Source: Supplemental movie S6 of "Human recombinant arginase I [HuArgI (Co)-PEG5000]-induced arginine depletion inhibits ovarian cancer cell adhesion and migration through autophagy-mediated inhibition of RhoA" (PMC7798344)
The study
The authors culture human ovarian cancer cell lines, remove arginine with a pegylated recombinant human arginase I (hArgI), and study migration, adhesion, autophagy and the small GTPase RhoA.

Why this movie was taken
It compares cells in which autophagy and RhoA were manipulated. All are SKOV3 ovarian adenocarcinoma cells moving randomly in serum. Five panels, left to right: untreated control; rapamycin (autophagy activator) + empty vector; rapamycin + constitutively active RhoA (RhoA-CA); hArgI + chloroquine (autophagy inhibitor) + luciferase siRNA (control siRNA); hArgI + chloroquine + RhoA siRNA (RhoA knock-down). Phase contrast, 20X objective, no fluorescent marker; bright halos are optical. One frame per minute for 2 h (120 frames). No clock, labels or scale bar are visible in the first and last frames. The panels look like cropped regions, but the caption does not say so.

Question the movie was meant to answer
How do the movements of the cells compare across the five conditions?

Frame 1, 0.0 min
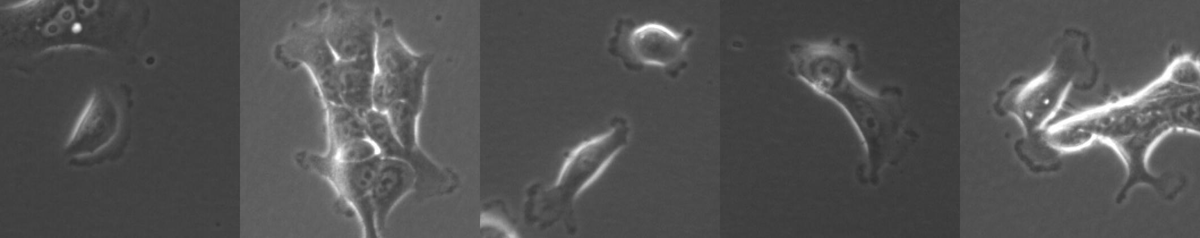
SKOV3 cells crawl by coupling protrusion to contraction. Actin polymerisation, typically driven by Rac and Arp2/3, pushes out a thin lamellipodium that anchors through integrin adhesions. RhoA, acting through ROCK and formins, builds contractile actomyosin, matures adhesions and helps pull up the rear, so too little or too much RhoA can hinder movement. Arginine loss and rapamycin both lower mTORC1 activity and induce autophagy, while chloroquine blocks its final lysosomal step. In mouse fibroblasts, autophagy lowers active RhoA by degrading its activator GEF-H1 (PMC5085165). The experiment asks whether autophagy affects motility through RhoA, by adding active RhoA when autophagy is on and removing RhoA when its flux is blocked.

All five conditions start with attached cells that have ruffled edges. The control cell is already polarised, a half-moon with a broad lamella along its convex side. The rapamycin/vector cells sit in a cohesive cluster, protruding at its corners. With RhoA-CA, one cell is compact with a ruffled fringe and another is spindle-shaped with a fan at one end. The hArgI/chloroquine control shows two nuclei sharing one long concave edge, so it is a joined pair or one binucleate cell; bright material lies beside the upper nucleus. In the RhoA knock-down, lobes spread from what is probably a pair of touching cells, beside granular, elongated neighbours whose concave edges suggest tension between adhesions, so contractility is probably not abolished. One frame cannot show speed, and contact with neighbours may itself restrain movement.

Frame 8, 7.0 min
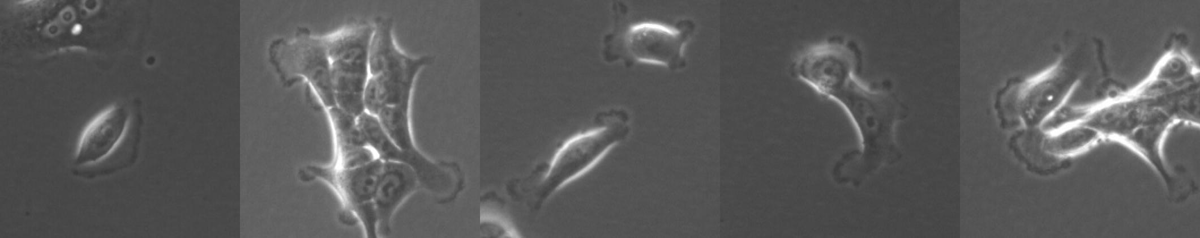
Within seven minutes the cells are remodelling their edges, and two of them already couple this to body displacement. The control cell's lamella advances while the cell body follows and the opposite edge moves up, so adhesion turnover and rear release keep pace with protrusion. The RhoA-CA spindle cell narrows its fan, broadens its other tip slightly and shifts its nucleus toward that side about as far as the control's, roughly a sixth of a body length. Active RhoA therefore does not freeze it, although its fronts still compete. The compact RhoA-CA cell becomes angular with ruffles at opposite ends and barely moves.

The rapamycin/vector cells enlarge a rounded corner lamella but keep their junctions, and the cluster stays put; neighbour attachment probably restrains them. The hArgI/chloroquine control rounds its tapered end into a lamella while its nuclei barely shift.

In the RhoA knock-down, the upper of the two free-edge cells pushes a lobe towards its neighbour's margin. The neighbour's forked process loses one branch within about four minutes and straightens along the other, probably through adhesion release under tension. This supports residual contractility, though ROCK activation by RhoC or incomplete knock-down could supply it.

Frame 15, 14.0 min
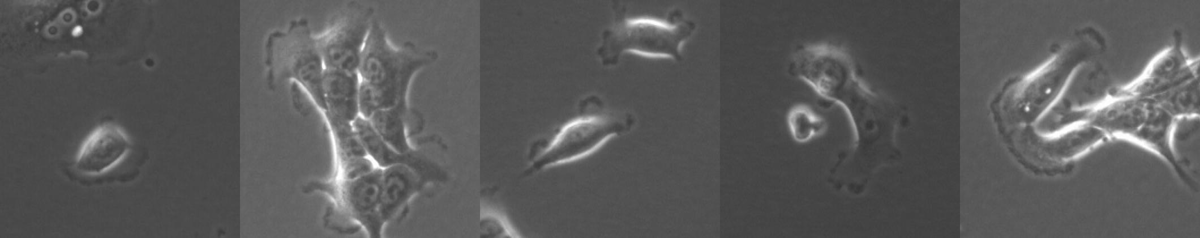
The control cell is turning rather than running straight: its lamella swings from one flank to an adjacent side while the opposite tip pulls in, so the body shortens and becomes rounder. Protrusion has probably been redirected, with contraction still clearing the old end.

The RhoA-CA spindle cell is now moving at least as fast. Its fan collapses into a thin tail from about 10 min, its nucleus shifts away from that end by roughly a fifth of a body length, and a small ruffle buds from the flank. The former fan has become a rear, and contraction is probably helping to draw it in. The compact cell lengthens between ruffled ends.

The rapamycin/vector cluster loses the rounded corner lamella it had been enlarging, mostly after 10 min, while other corners keep ruffling. Its protrusive machinery works, but the cluster gains little ground. The hArgI/chloroquine control grows a small ruffle from its concave edge beside the upper nucleus. The lobed, refractile body arriving beside it tumbles far too fast to be crawling; it is probably a loose dying cell or fragment.

In the RhoA knock-down, the notch between the two free-edge cells fills, so their lamellae form one broad crescent with a seam still visible between them. Protrusion does not seem to need full RhoA levels.

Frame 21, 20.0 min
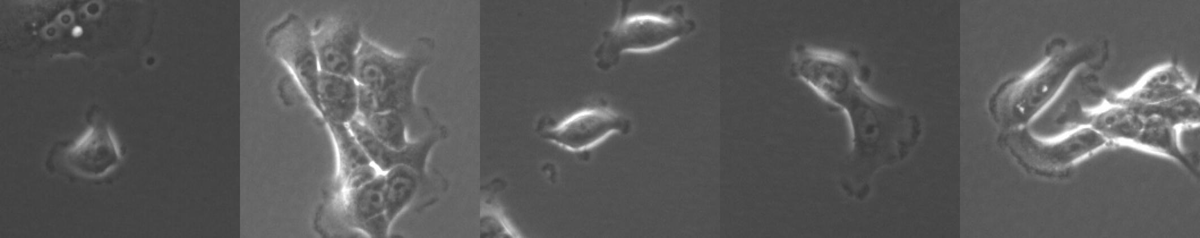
The control cell keeps steering: its lamella builds toward one end while the flank behind it draws into a straight, bright edge. The turn costs it distance, so the body moves little.

The rapamycin/vector cluster trades protrusions, losing thin corner processes while broadening a lamella at another corner, and its junctions hold.

With RhoA-CA, the spindle cell finishes drawing in its thin tail by about 17 min. The tail shortens minute by minute rather than in one snap, which suggests adhesions giving way in turn under steady contraction. The body shifts only slightly and ruffles remain at both ends. Its neighbour fans out one end.

In the hArgI/chloroquine control, the loose body crosses the flat region at 15 min and is gone by 16, so it was floating. The edges of the flat region ruffle, but neither nucleus shifts much.

The RhoA knock-down cells keep their joint ruffled crescent without leaving their neighbours, again separating protrusion from travel.

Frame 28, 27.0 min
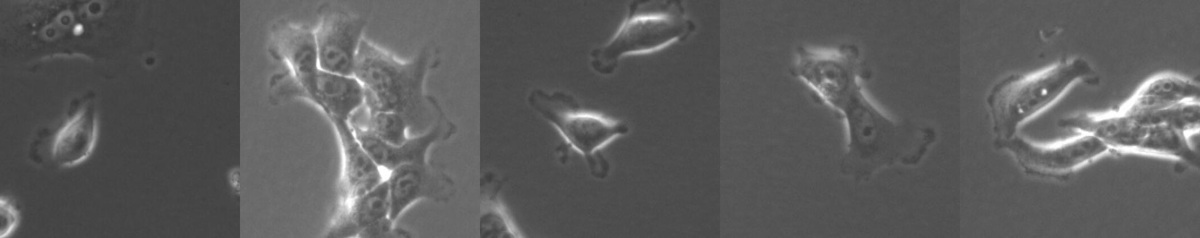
The rapamycin/vector sheet begins to open from within: from about 21 min a small cleft appears where several inner cells meet, and by 27 min it is a clear gap exposing bare substrate. The outer margins still hold, and the free edge opposite the ruffling side bows further inward as a lower lamella shrinks. Tension between adhesions is probably pulling the weakest junctions apart.

The control cell has turned its steering into travel: as its lamella ruffles at one end, the body moves toward it by about a third of a body length and the opposite end tapers into a teardrop tail, so rear contraction now lines up with the front.

The RhoA-CA spindle cell becomes three-cornered: from about 24 min it extends a long process while another arm forms from its flank, so fronts pull in different directions and the nucleus hardly moves. Active RhoA clearly permits protrusion here. The hArgI/chloroquine control swaps a lower lobe for a side process, its nuclei nearly fixed.

In the RhoA knock-down, the lobe facing the neighbours withdraws, mostly by 24 min, and the crescent narrows as the two cells' shared end thins. A neighbour rounds into a smooth dome after losing its corner, again suggesting residual contractility.

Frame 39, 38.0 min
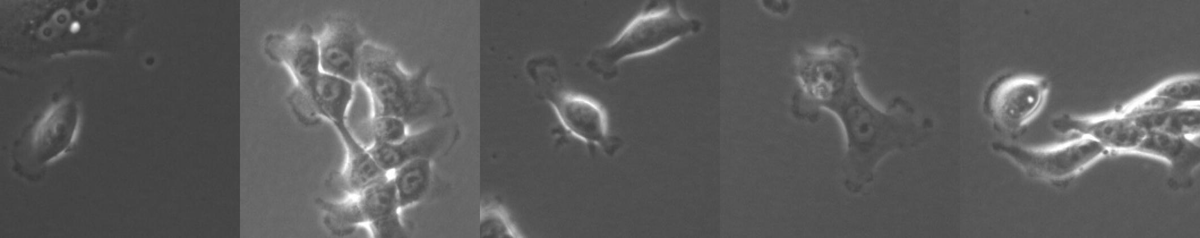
The two free-edge RhoA-depleted cells come apart at their shared end by about 31 min, each keeping its own edge. The upper cell then holds its long arm until 34 min and reels it in by 38 min, rounding into a dome with a thin fringe at the far side. This slow hold and fast recoil fits adhesion release under tension, so contractility clearly persists with RhoA reduced. Losing the arm moves the cell's outer side little.

The control cell keeps crawling: its teardrop tail shortens as the lamella and nucleus advance, by less than a body length.

In the rapamycin/vector cluster, the inner gap widens and one bridging cell thins into a strand, so more contacts are yielding to tension, though the group stays joined.

The RhoA-CA cell drops one of its three corners, mostly between 34 and 36 min, keeps extending its long process, and its nucleus moves toward that process; contraction may be selecting an axis. The hArgI/chloroquine control regrows a lower lobe while both nuclei stay nearly fixed. The bright material beside its upper nucleus becomes more ring-like from about 34 min, perhaps a vacuole or engulfed debris.

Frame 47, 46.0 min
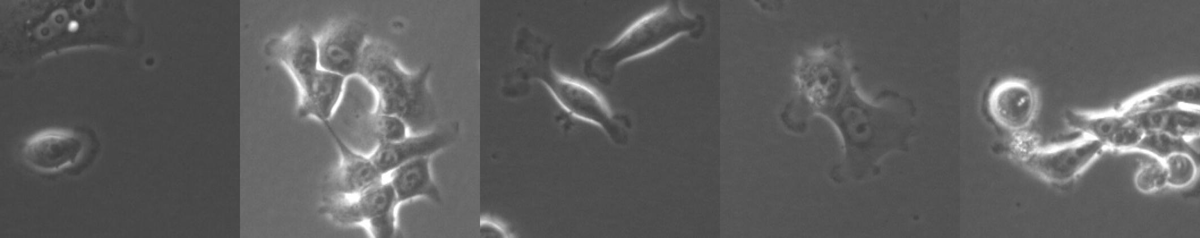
The control cell repolarises: its old lamella collapses and the tapered tail pulls in, rounding the body by about 42 min, and by 46 min a new lamella spreads along the former rear and flank. Front and rear identities swap within minutes, at the cost of net progress.

The RhoA-CA spindle cell keeps travelling while it lengthens at both ends and splits its leading fan into two lobes. Its nucleus moves toward this fan nearly as far as the control's does in the same interval, and now lies most of a body length from its starting place. Active RhoA therefore permits sustained displacement, even with rival fronts. Its neighbour has stretched into a spindle but stays in place.

In the rapamycin/vector cluster, the inner gap widens and the bridging strand thins further, while outer lamellae withdraw into pointed corners. Tension is probably pulling cells apart faster than they crawl. The hArgI/chloroquine control reshapes its side lobes around nearly fixed nuclei.

In the RhoA knock-down, the domed cell becomes almost spherical, through further retraction or possibly early mitotic rounding. The blistered, granular bodies appearing after 43 min are probably dying cells drifting in, since the cluster's edge persists beneath them, though sudden blebbing there remains possible.

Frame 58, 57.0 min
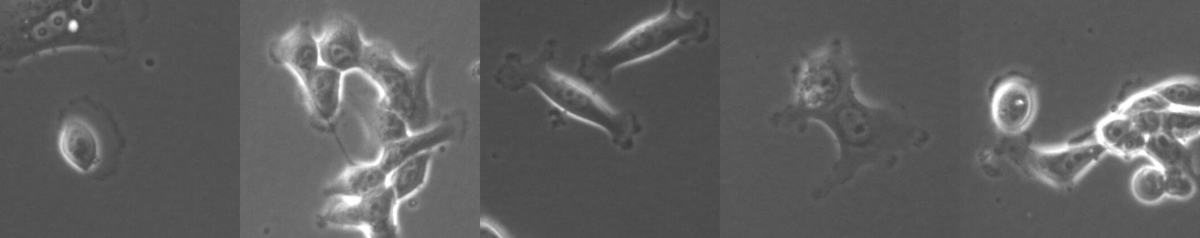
The control cell turns its repolarisation into travel. Its new lamella spreads into a broad crescent while the body swings crosswise behind it and moves roughly half a body length that way, so the former rear is now a working front.

In the RhoA knock-down, the cluster's pointed tip lets go between 53 and 55 min and snaps into a smooth, rounded edge, again the signature of adhesion release under tension. The domed cell turns from sphere to oval without dividing and keeps a ruffled fringe, so mitotic rounding looks less likely than retraction. The blistered bodies jump across the cluster's edge between frames, confirming that they are loose, probably dying cells.

In the rapamycin/vector cluster, the bridging strand thins to a thread but still holds, and the upper cell recoils into a rounded end.

The RhoA-CA spindle cell stops travelling and lengthens instead, stretched between two ruffled ends while its nucleus barely moves; evenly matched fronts probably cancel. The hArgI/chloroquine control draws its lamella into narrow, tapering arms with concave edges between them, its nuclei still nearly fixed; it reshapes without travelling.

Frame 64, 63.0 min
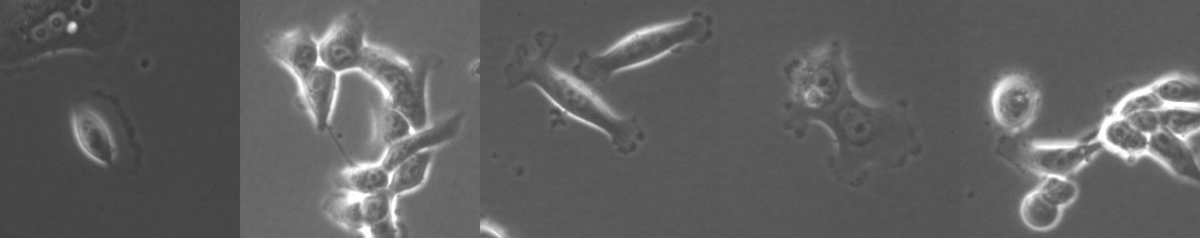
The control cell now moves as a steady crescent: its lamella holds along one broad flank while the elongated body, lying crosswise behind it, advances further the same way. Its new polarity has therefore lasted beyond the turn, with rear release keeping pace.

In the hArgI/chloroquine control, lamella fills the space between two of the narrow arms, turning a concave margin into a broad, ruffled sheet as the lower arm shortens. Actin-driven protrusion is clearly intact, but both nuclei stay almost fixed, so it still does not become travel.

The RhoA-CA spindle cell keeps one end divided into two ruffled lobes and its opposite front spread, again with little net shift. Its neighbour is now a long spindle ruffled at both ends, held out between the same kind of opposing fronts.

In the rapamycin/vector cluster, the upper cell's end is drawn back into a point along a taut, straighter thread, so the link still carries tension.

In the RhoA knock-down, a tapered neighbour smooths its angular lower corner by about 60 min, probably through local adhesion release. The blistered pair tumbles clear, leaving the attached cells intact, which argues against blebbing by the cluster itself.

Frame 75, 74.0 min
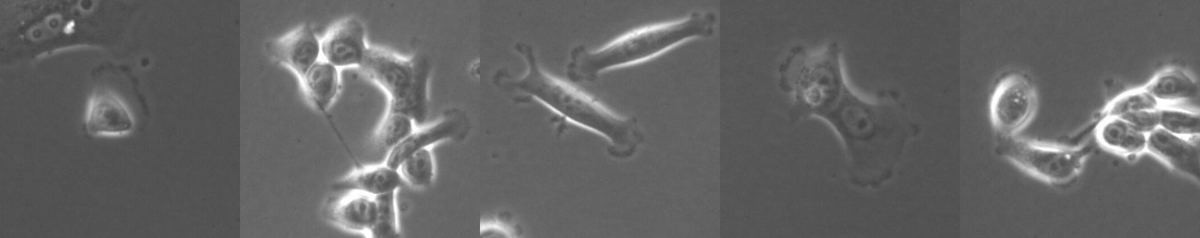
The control cell steers again without losing its polarity: its lamella swings round from the flank toward one end and the body follows, toward the large neighbour. The opposite tip holds until about 72 min, then pulls in by 74 min to leave a straight rear edge, probably adhesion release followed by actomyosin contraction.

In the rapamycin/vector cluster, the upper cell withdraws its pointed end into a rounded body and pays out a longer thread, which still holds. Membrane tethering thus outlasts the loss of broad contact, while the group goes nowhere.

The RhoA-CA spindle cell deepens its forked end into two arms, keeping its opposite fan, so rival fronts persist. The hArgI/chloroquine control narrows its lower lobe by 67 min and broadens it again by 74 min around nearly fixed nuclei.

In the RhoA knock-down, a thin fringe beside the domed cell withdraws after 70 min, and that cell tapers toward its neighbour's thin margin, apparently touching it. It still has not divided.

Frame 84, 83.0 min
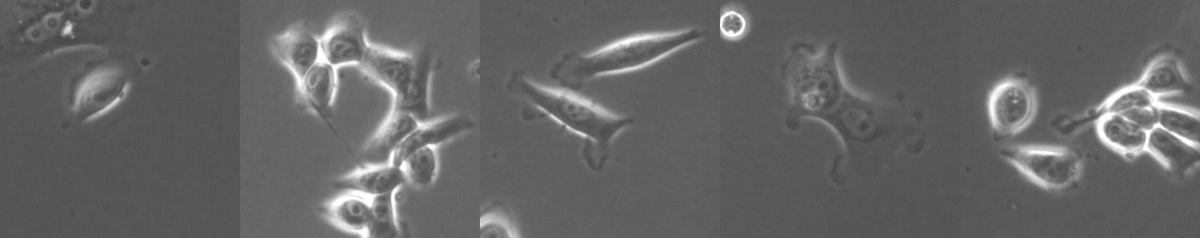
Tension now breaks a cell-cell link in the RhoA knock-down, in two steps. The lower cell's tapered end, still joined to the cluster at 74 min, lets go by about 76 min and smooths into a curve. A thin process from the cluster still touches the lower cell to about 79 min and stands clear by 82, ending in a ruffled knob. The cells part by recoil more than by crawling, which again suggests residual contractility. The domed cell rounds again without dividing.

In the rapamycin/vector cluster, the thread between the upper and lower cells becomes much fainter but still spans the gap. It is probably thinning into a membrane tether or retraction fibre, and the upper cell barely moves.

The RhoA-CA spindle cell moves its fork from one end to the other: one arm is lost as the opposite fan splits into a point and a lobe. Its neighbour tapers one end and broadens the other, becoming more polarised.

The control cell's body advances toward its large neighbour, but its lamella shrinks as it elongates, so protrusion may be pausing. The hArgI/chloroquine control hollows its broad sheet back into narrow arms, its nuclei nearly fixed.

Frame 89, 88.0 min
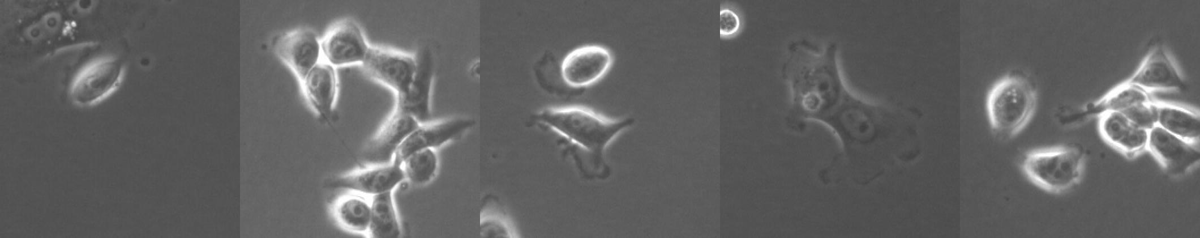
The RhoA-CA neighbour now completes a full crawling stroke: its long tail lets go and snaps in, mostly between 83 and 84 min, then the teardrop rounds into an oval over about three minutes. The fast recoil suggests adhesion failure under stored tension, and the slower rounding continued cortical contraction. Its front lamella stays anchored and spreads slightly, so the body is carried forward by about one rounded-cell diameter; active RhoA supports real, if jerky, displacement. The forked cell beside it draws in one end, keeps its rival arms and shifts toward its lobed lamella.

In the rapamycin/vector cluster, the thread is faint but unbroken. It still runs straight from the upper cell's pointed end to the lower group, and the upper cell hardly moves.

The RhoA-depleted lower cell pulls in its tapered tip, mostly by 86 min, another sign of residual contractility. The hArgI/chloroquine control fans its lower arm into a thin sheet around nearly fixed nuclei. The control cell, close to its large neighbour, advances only modestly, perhaps restrained by contact.

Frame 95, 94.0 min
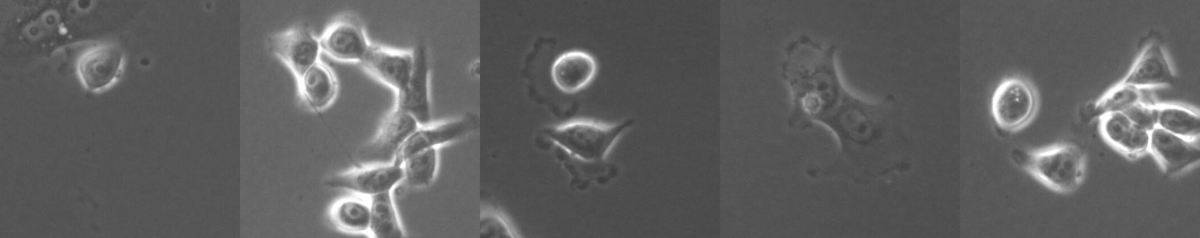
The RhoA-CA neighbour that has just released its tail now renews its front. Its thin lamella expands steadily into a broad, lobed crescent, while the oval body rounds and shifts toward it by about a third of a diameter. Protrusion therefore outruns body translocation, probably because cortical tension keeps the body compact while actin assembly pushes the edge. The forked cell, although still stretched along its taut arm, creeps toward its lobed lamella.

In the rapamycin/vector cluster, the upper cell draws in its leftover stub and rounds up, mostly after 90 min. The faint thread still runs from the rounded cell to the lower group, so rounding did not need it to break; local adhesion release or cortical contraction is more likely. The cell does not migrate.

In the RhoA knock-down, the cluster's knob-ended process is reeled in gradually, while the separated lower cell extends a new tapered arm toward the domed cell. Protrusion and retraction both persist.

The control cell pulls in its rear tip and becomes compact, advancing a little beside its large neighbour. The hArgI/chloroquine control loses its side lamella to a concave edge while its lower sheet widens, again around nearly fixed nuclei.

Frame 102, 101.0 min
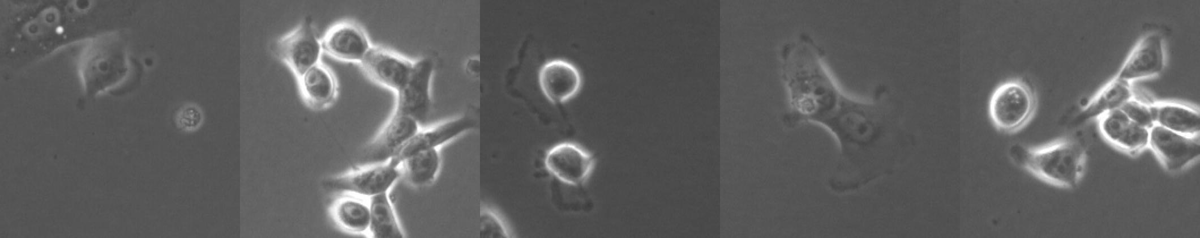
The RhoA-CA forked cell finally resolves its tug-of-war. Its taut arm holds through 100 min, then lets go and snaps in by 101 min, rounding the body toward the lobed lamella, which stays spread. Such speed suggests adhesion failure releasing stored actomyosin tension, the stroke its neighbour made earlier. That neighbour becomes drop-shaped, creeping toward its crescent while a narrow process lengthens from its lower side over several minutes. Active RhoA thus permits protrusion, with displacement coming in jerks.

The control cell flattens and loses its bright rim as its lamella spreads on the side away from the large neighbour; contact may be redirecting it. The round, granular body appearing at 100 min is loose, not a migrating cell.

In the RhoA knock-down, one cluster cell stretches into a spindle and re-extends a process toward the lower cell, while its upper neighbour lengthens; the domed cell stays undivided. The hArgI/chloroquine control narrows its lower sheet around nearly fixed nuclei, and the rapamycin/vector cluster barely changes.

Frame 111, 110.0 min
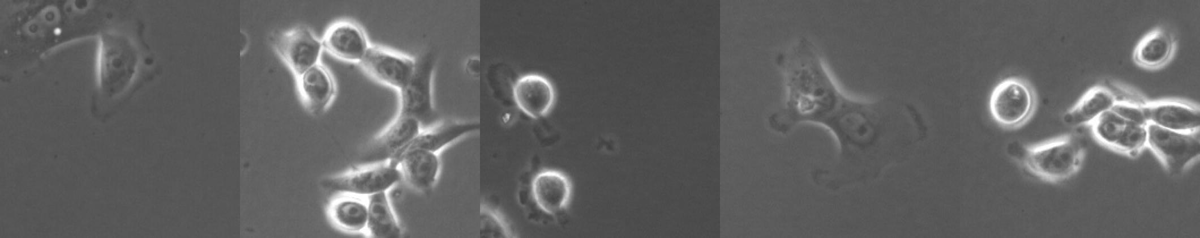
Both RhoA-CA cells now travel, each by roughly half a body diameter or more. The upper cell's domed body slides steadily into its crescent, shortening the lamella's long lower edge, while its narrow process ends in a small fan by 106 min. The lower cell rounds within a minute or two, then glides as its lamella shifts from below to the flank. Contraction is probably keeping the bodies compact while anchored lamellae set direction, so active RhoA can support smooth translocation as well as jerks.

In the RhoA knock-down, the upper cluster cell stays stretched through 108 min but is a detached oval by 110 min. Its partner has also recoiled into a short, rounded form. Loss of attachment under tension best explains this paired recoil, again implying residual contractility.

The control cell draws a taut edge beside its large neighbour and lengthens with its lamella on the far side, moving modestly away. The hArgI/chloroquine control regrows a side lamella around nearly fixed nuclei; the rapamycin/vector cluster remains in place.

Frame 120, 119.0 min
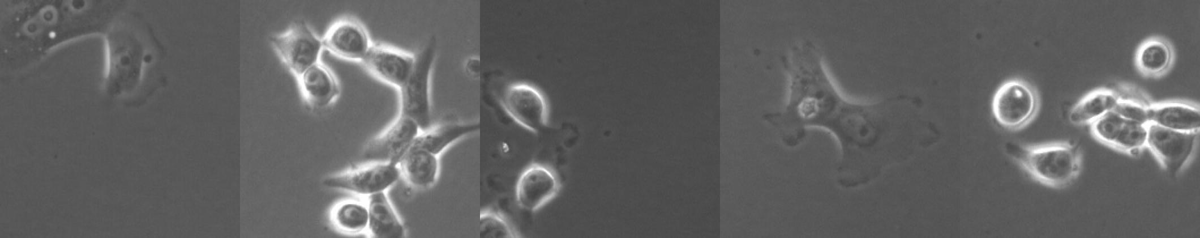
The RhoA-CA cells fall back from gliding into competition between fronts. The upper cell widens the small fan on its lower process into a ruffled lamella that meets a protrusion from the lower cell by about 113-114 min, then fills the gap between them. Its body is drawn into a teardrop between this sheet and the older crescent, and both bodies shift only modestly. Active RhoA therefore leaves Rac-type protrusion working, but does not guarantee one stable front.

The control cell pulls in its tapered tip and spreads a lamella away from its large neighbour, gaining slightly. The hArgI/chloroquine control broadens its sheet around nearly fixed nuclei. In the RhoA knock-down, the detached oval rounds up and the domed cell ends undivided. The rapamycin/vector cluster stays put, with a trace of its thread still detectable.

Over two hours, the control travels repeatedly. One RhoA-CA cell travels early, stalls, then moves again in another direction, while its neighbour travels mainly after 83 min. The other conditions mostly reshape or recoil. With so few cells and unequal crowding, this cannot establish that RhoA mediates autophagy's effect.

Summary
SKOV3 cells travel when a lamella anchors ahead, actomyosin moves the body and rear adhesions release. If fronts compete or links hold, the same machinery only changes shape.

The control cell coupled these steps repeatedly: it steered early, swapped front and rear at about 46 min, then advanced as a crescent to about 74 min before reaching its large neighbour.

The rapamycin/vector cluster began to open at about 21-27 min and became an arc by 63 min. A thinning thread still spanned the gap near the end, and its rounder cells did not disperse.

One RhoA-CA cell moved most of a body length by 46 min, stalled between rival fronts, then turned back after 83 min. The other stretched in place, then travelled about three rounded-cell diameters from its start, mostly after its tail snapped at 83-84 min. A second release (100-101 min) and smooth gliding (101-110 min) followed.

The hArgI/chloroquine control kept remodelling lamellae while its two nuclei shifted by less than about one nuclear diameter.

RhoA-depleted cells separated (by 31, 82 and 109 min), recoiled and rounded, so some contractility persisted. The signalling behind these behaviours was not visible.

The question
The movie answers this partly. The control and RhoA-CA cells move most. The control covers the longest path (about 250 pixels, against roughly 200 and 180 for the two RhoA-CA cells) but keeps turning, so it ends only 67 pixels from its start; the RhoA-CA cells end 53 and 141 pixels from theirs. The rapamycin/vector cluster opens but stays put, which fits active RhoA restoring motility when autophagy is induced. The hArgI/chloroquine control protrudes actively but gains little ground, and RhoA-depleted cells mainly retract and round, so knock-down changes shape and protrusion more clearly than travel. There is no hArgI-alone panel here. In companion movies of the same study, one cell given hArgI alone narrows and stays put (S1), while a rounded hArgI/chloroquine cell with a broad lamella crawls several diameters (S5), so the poor travel of this movie's chloroquine control may not be typical. Few cells and unequal crowding prevent any conclusion about mechanism.

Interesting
1. RhoA-depleted cells become domes (the first by about 38-46 min, another by 119 min), although in macrophages loss of both RhoA and RhoB severely impairs tail retraction while single loss is mild (PMC4848558). Residual RhoA, RhoB or RhoC, or weaker adhesion after arginine loss, as seen in glioblastoma cells (PMC4282698), could explain this. The rounding is clear; its cause is uncertain. Test with RhoA/B/C blots, ROCK inhibition, myosin phosphorylation and a live death dye.

2. The rapamycin/vector cells lose broad contacts without scattering. Tension may be rising or spreading adhesion falling, while crowding alone may limit travel. A rapamycin group in companion movie S5 also narrows into a bent chain without leaving its place, so the pattern is seen twice, though I am still unsure that rapamycin causes it. Test with sparse and dense cultures, E-cadherin and paxillin imaging, and laser cutting of the threads.

3. Bright material beside the upper nucleus of the hArgI/chloroquine control is present from the start, looks ring-like from about 34 min and stays with the nucleus to the end. Such persistence argues against passing debris. It could be a chloroquine-swollen lysosome, or engulfed or firmly attached debris. My confidence in its identity is low. Test with LAMP1 or dextran labelling, z-stacks and a chloroquine-free control.

